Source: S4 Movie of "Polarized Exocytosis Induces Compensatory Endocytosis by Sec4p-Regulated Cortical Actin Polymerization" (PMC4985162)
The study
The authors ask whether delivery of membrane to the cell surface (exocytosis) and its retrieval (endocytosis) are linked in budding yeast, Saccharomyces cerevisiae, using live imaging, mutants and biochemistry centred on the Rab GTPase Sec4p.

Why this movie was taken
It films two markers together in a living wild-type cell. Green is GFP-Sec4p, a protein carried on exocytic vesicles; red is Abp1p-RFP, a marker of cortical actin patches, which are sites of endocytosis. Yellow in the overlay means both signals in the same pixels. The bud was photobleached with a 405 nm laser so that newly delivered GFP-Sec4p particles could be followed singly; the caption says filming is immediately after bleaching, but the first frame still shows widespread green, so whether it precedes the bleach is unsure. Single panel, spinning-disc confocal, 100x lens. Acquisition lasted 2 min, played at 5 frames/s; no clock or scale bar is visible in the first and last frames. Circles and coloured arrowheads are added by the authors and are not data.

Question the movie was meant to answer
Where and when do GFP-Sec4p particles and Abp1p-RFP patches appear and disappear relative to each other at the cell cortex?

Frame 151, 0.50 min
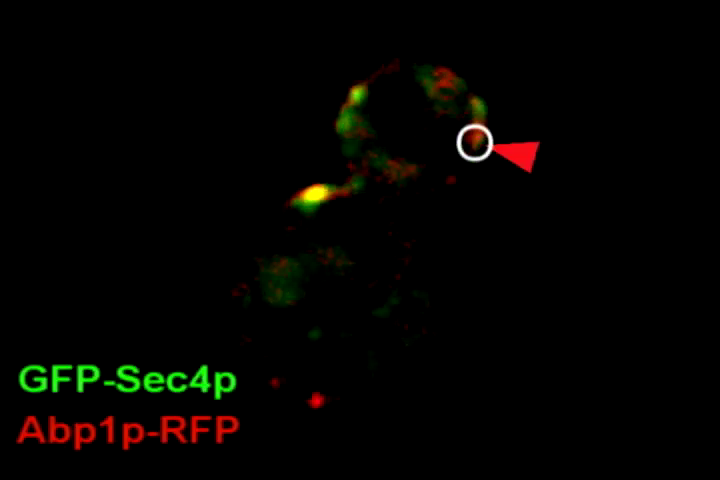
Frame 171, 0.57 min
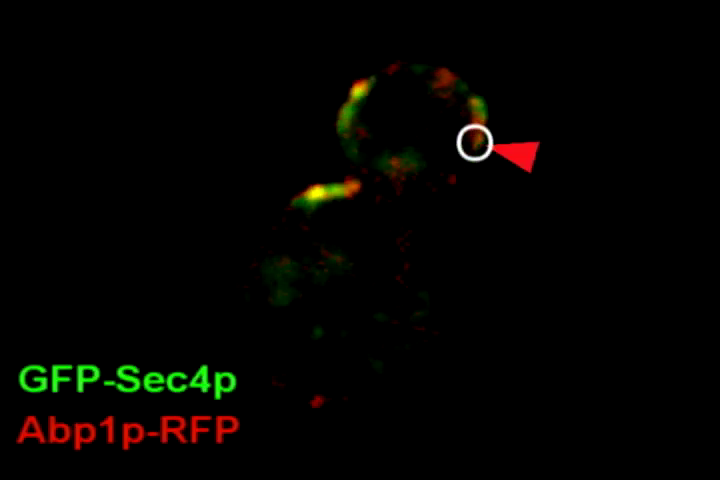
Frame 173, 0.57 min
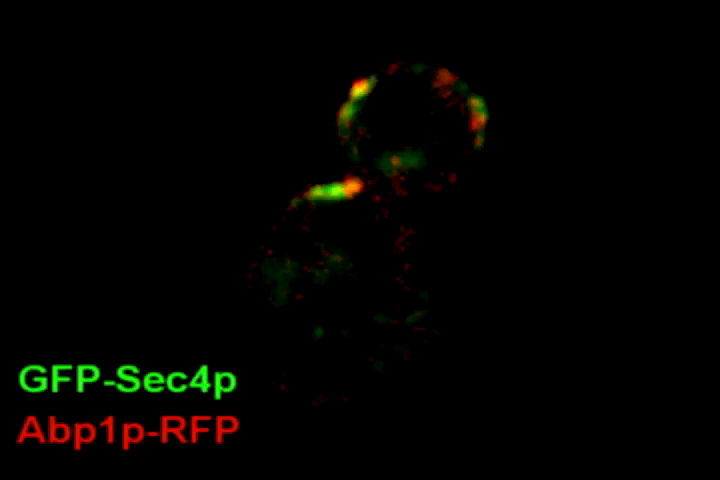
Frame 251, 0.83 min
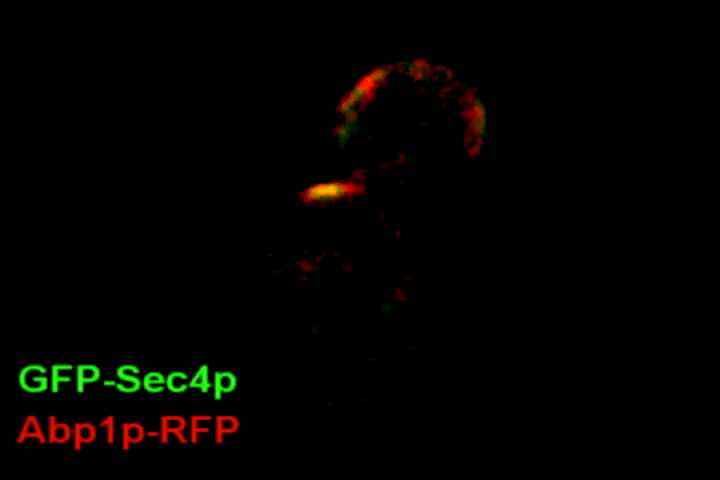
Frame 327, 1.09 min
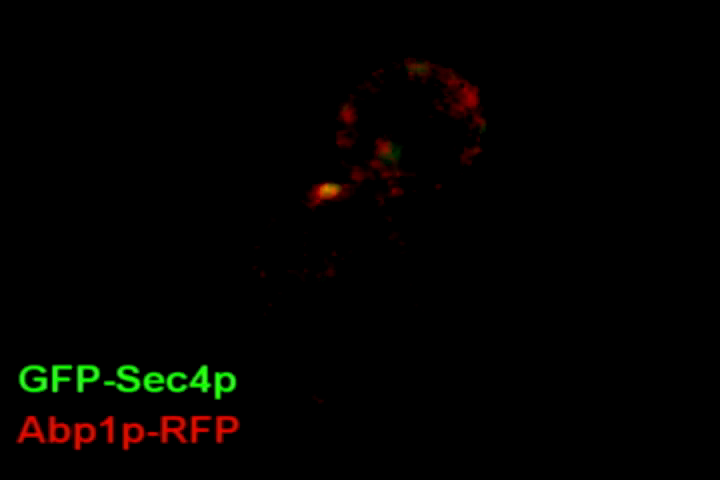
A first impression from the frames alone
The centre of the shoulder zone inverts within seconds: actin flanked by Sec4p becomes Sec4p flanked by actin. Seen: near 0.68 min Abp1p fills the middle of the bar with Sec4p at both ends. By 0.74 min Sec4p fills the middle with Abp1p at both ends. By 0.83-0.86 min the bar is mostly overlap, with Abp1p at its inner end. Sec4p is falling elsewhere, so bleaching alone cannot produce the central Sec4p gain. Inference: delivery and retrieval may alternate locally, with endocytic actin clearing the centre, vesicles filling it, and actin bordering and re-invading it. That is closer to a spatial pulse or relaxation cycle than a one-way vesicle-then-patch order at a point. Sideways motion of two overlapping clusters, or a focus shift, could imitate it.

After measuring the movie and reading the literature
Vesicle marker refills middle of growth patch
In one yeast cell, the vesicle marker in a small patch beside the neck goes from sitting at the two ends to filling the middle within about four seconds, but the actin marker stays in the middle, so the two join up and do not swap places.

Missing tests first. No stack through depth, no second bar in another cell and no mutant at this site was available, and the attempt to measure S1 failed. What follows is one event in one bar of one cell.

The bar beside the neck holds both the vesicle Rab Sec4p and the endocytic actin marker Abp1p. It may be a next bud site, but no polarity or septin marker shows that.

The green half of the finding is real. At frames 201-205 Abp1p fills the middle and Sec4p lies at both ends; by 217-225 Sec4p peaks in the middle. Central Sec4p rises from 28 to 106 in about 4 s while green in the bud and mother boxes falls, so bleaching is not the cause.

The red half was found in 0 of 1 events. Abp1p's middle third stays above both flanks, and the profiles go from r=0.02 to 0.98. Separation becomes overlap; Sec4p joins actin. Abp1p does fall by about a fifth, perhaps more, because red is clipped. Many displayed images look like blends, so the change spans perhaps one or two exposures.

A clean exchange occurs earlier and in the opposite order: Sec4p peaks in the centre at 34.8 s and Abp1p at 41.8 s. The delay resembles the roughly 6 s in Fig 1D, but only 1 of 4 central Sec4p peaks behaves this way, and its start coincides with a less stable bud view.

Is it a cycle? Changes in the two markers are positively correlated at zero lag, which speaks against simple alternation. Two measurements are less tidy. Red tends to change one sample before green (0.37; 0.47 without the disputed interval), against a general Sec4p-first order. A negative correlation at +2 samples strengthens from -0.14 to -0.29 when that interval is removed, so a delayed opposite change is not excluded. Unknown channel order limits all these lags. After frame 217 Sec4p stays central and fades.

The simplest account, inferred, is turnover of unresolved clusters: vesicles stay tethered about 4.7 s and move at microns per second. Allowing for bleaching, bar Sec4p rises, so arrival or local focus entry is needed besides rearrangement.

The source paper, the nearest opened work, reports Sec4p-then-Abp1p at single particles and excludes crowded ones. What is left is a description of one bar; the pulse is unsupported.

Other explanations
(1) Local delivery/retrieval pulse or relaxation cycle (first reader), about 10%. For: one Sec4p, then Abp1p, then Sec4p sequence at the centre, 34.8-44.6 s; negative increment correlations beyond surrogates at +2 and +3 samples of 7 frames (-0.24, -0.30) and at +1 and -3 samples of 14 frames (-0.32, -0.24). The +1 value falls to -0.01 without 160-225, but the +2 value goes from -0.14 to -0.29, so a delayed opposite change is not fully removed. Against: Abp1p is still at the centre when Sec4p returns; only 1 of 4 central Sec4p peaks shows a clean exchange; after frame 217 Sec4p stays central and fades, with no further turn; zero-lag covariance is positive.

(2) Focus or plane change, about 15%. For: single plane or projection unknown; Sec4p total is high relative to bleaching; 161 to 175 has bud r about 0.62 and a 2.6 px apparent shift, though an author circle also vanishes there. Mother-box red r falls to 0.49 at 211 to 217. Against: bud-box r is 0.89-0.99 in each of 203-211, 211-217, 217-225 and measured bud shift is 0.2 px or less. These are short, partly blended steps, and the direct 203-225 bud correlation was not computed, so this is weaker than it looks. Local movement in z within the bar is not excluded.

(3) Lateral motion of two or more clusters, about 10%: not excluded. One rigid cluster is disfavoured, since two Sec4p ends are replaced by one centre while red hardly moves.

(4) Bleaching alone: rejected for the green gain. Saturation and frame blending affect red peaks and timing and cannot be undone.

(5) Channel time offset: 51 ms GFP and 505 ms RFP exposures and unknown channel order make second-scale order between colours insecure. This limits every lag above.

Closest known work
Nearest opened: PMC4985162 (source, by passages and Fig 1). Same markers; Sec4p then Abp1p by about 6 s at single bud-cortex particles. Left as new: only a description of one dense neck-side bar in which Sec4p goes from ends to centre with Abp1p still there.

PMC9671497 (opened by passages): Sec4 vesicle tethering about 4.6-4.8 s and many events per bud; explains the time scale. No paired Abp1p imaging in the passages read.

PMC4728132 (opened by passages): GFP-Sec4 and Abp1-mCherry gather at competing polarity clusters, and the winner fluctuates; imaged against Bem1, on minutes.

PMC7328677 (review, opened by passages): Cdc42-GTP wanders around the old septin ring in axial budding; cites Jose et al. 2013 on endocytic corralling of exocytosis. Jose et al. was not found by search and not read.

PMC9027094 (opened by passages): polarity-site movement in mating; cites actin-driven wandering; no matching Sec4/Abp1 measurement in the passages returned.

PMC11259211 (title/abstract only): Arp2/3-dependent endocytosis supports Cdc42 oscillations in fission yeast.

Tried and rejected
Lag correlation of normalised levels peaked at -1 sample (red earlier, 0.71, against 0.68 at zero), but its null was shifted by slow drift, so it was set aside; increment correlations with surrogates and a jackknife replaced it. My earlier statement that the negative correlation disappears without frames 160-225 was incomplete: it holds at +1 sample but not at +2. The 7 s delay as a rule for the bar was dropped (1 of 4 peaks). Pure convergence was dropped as the sole account after allowing for bleaching. A bud-cortex kymograph was contaminated by author circles; by eye it shows one long Sec4p streak turning yellow then red. S1/S2 kymographs crashed. Blend reconstruction was only approximate. The first crop missed most of the bar.

